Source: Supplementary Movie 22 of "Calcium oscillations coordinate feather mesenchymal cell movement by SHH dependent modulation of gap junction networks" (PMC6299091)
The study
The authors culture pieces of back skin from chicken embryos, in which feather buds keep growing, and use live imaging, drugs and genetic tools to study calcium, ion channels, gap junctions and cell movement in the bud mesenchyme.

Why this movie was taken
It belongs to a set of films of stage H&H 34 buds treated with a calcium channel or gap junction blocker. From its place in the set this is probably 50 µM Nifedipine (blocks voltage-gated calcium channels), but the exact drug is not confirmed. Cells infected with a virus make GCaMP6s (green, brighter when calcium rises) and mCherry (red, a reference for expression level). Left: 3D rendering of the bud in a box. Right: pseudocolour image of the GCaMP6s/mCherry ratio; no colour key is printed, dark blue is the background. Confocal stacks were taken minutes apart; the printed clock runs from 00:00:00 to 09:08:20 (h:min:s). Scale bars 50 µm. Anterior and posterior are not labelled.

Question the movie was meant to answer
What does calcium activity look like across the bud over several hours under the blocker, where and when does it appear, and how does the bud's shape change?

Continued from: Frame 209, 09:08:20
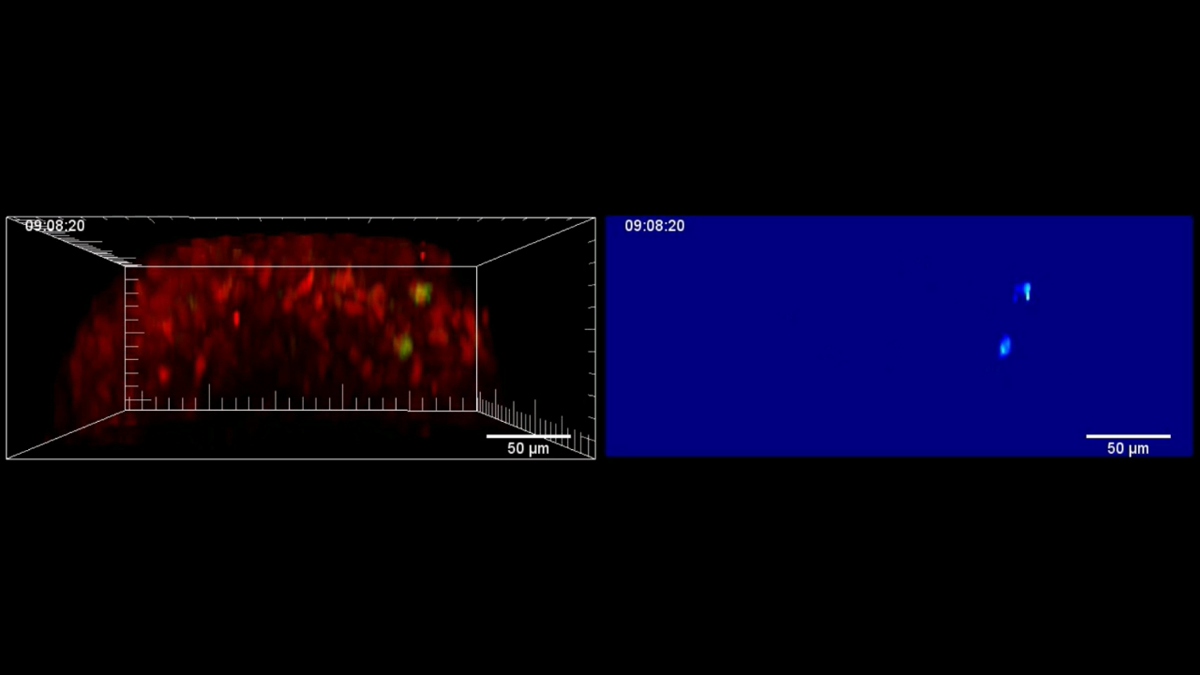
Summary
The feather bud is mesenchyme under epithelium, which normally grows into a posteriorly leaning outgrowth. Here scattered infected cells report calcium as the GCaMP6s/mCherry ratio under a blocker, probably nifedipine. At the start almost all are low. From 8 min single cells near the base and flank rise independently; a tip cell follows at 1 h 19 min, and small groups rise on opposite flanks at 1 h 35 min and 1 h 51 min. Activity then alternates between silence (1 h 59 min, 4 h 06 min, 4 h 22 min, 5 h 50 min, 6 h 13 min, 8 h 37 min) and scattered rises on both flanks. One upper-flank site flares from 4 h 30 min and again around 5 h 18–26 min. One central cell stays at the top of the ratio range from 6 h 29 min to 7 h 25 min, then fades without recruiting neighbours. Later rises are brief and end on one flank at 9 h 08 min. Store release, incomplete block, or the store-operated CRAC entry that this study's other films report in stage 35 buds could feed them.

Meanwhile marked cells rise roughly 40 µm over nine hours, fastest in the first (about 9 µm), through growth, drift or both.

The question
The movie largely answers this. Calcium activity is sparse, intermittent and unsynchronised: at any moment it fills at most about 0.6% of the ratio image. In a companion bud filmed on the same schedule, probably untreated although its treatment is not confirmed, the signal spreads through a broad band of mesenchyme after about 40 min, persists for hours and reaches about 24%. The contrast suggests that the blocker removes tissue-wide activity and leaves isolated transients. That companion is also quiet for its first half hour, so the silent start here is not itself evidence of block. No wave or lasting active zone appears, although stacks about 8 min apart would miss fast spread.

The bud rises from a low dome to a taller, steep-sided mound without visible lean, and its cells move mostly upward together. Published work reports that nifedipine-treated buds lose polarity and their cells move up without aligning along the anterior-posterior axis (PMC8214094). The top looks flat from 4 h 38 min, probably clipped, and the deep core dims progressively from about 3 h, so true height and late deep activity stay uncertain. The drug, axes and matching ratio scales are unconfirmed.

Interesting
First, the central cell's plateau of nearly an hour, while surrounding tissue stays mostly quiet, could be merged store-release pulses or calcium overload before death. I am confident of the plateau, not its cause; its GCaMP6s and mCherry both fall from 7 h 09 min while the ratio stays high. Faster imaging with a death dye, and store depletion with thapsigargin, would separate these.

Second, one upper flank is active repeatedly (1 h 35 min, 4 h 30 min to 5 h 42 min, 8 h 45 min, 9 h 08 min). It may hold excitable cells, perhaps on the posterior side, or simply be better infected or imaged. I am confident that one site there waxes and wanes between 4 h 30 min and 5 h 42 min, but the 8 h 45 min and 9 h 08 min rises appear to be in different neighbouring cells. Cell tracking, axis marking and repeat buds would test this.

Third, the bud keeps rising although tissue-wide calcium activity is missing, so upward movement may not need it while polarised lean does. Confidence is low: cells shift upward almost as a block, which drift would mimic, and lateral spreading is only a few per cent. Fixed landmarks, a taller imaging volume, EdU labelling and matched controls would test it.

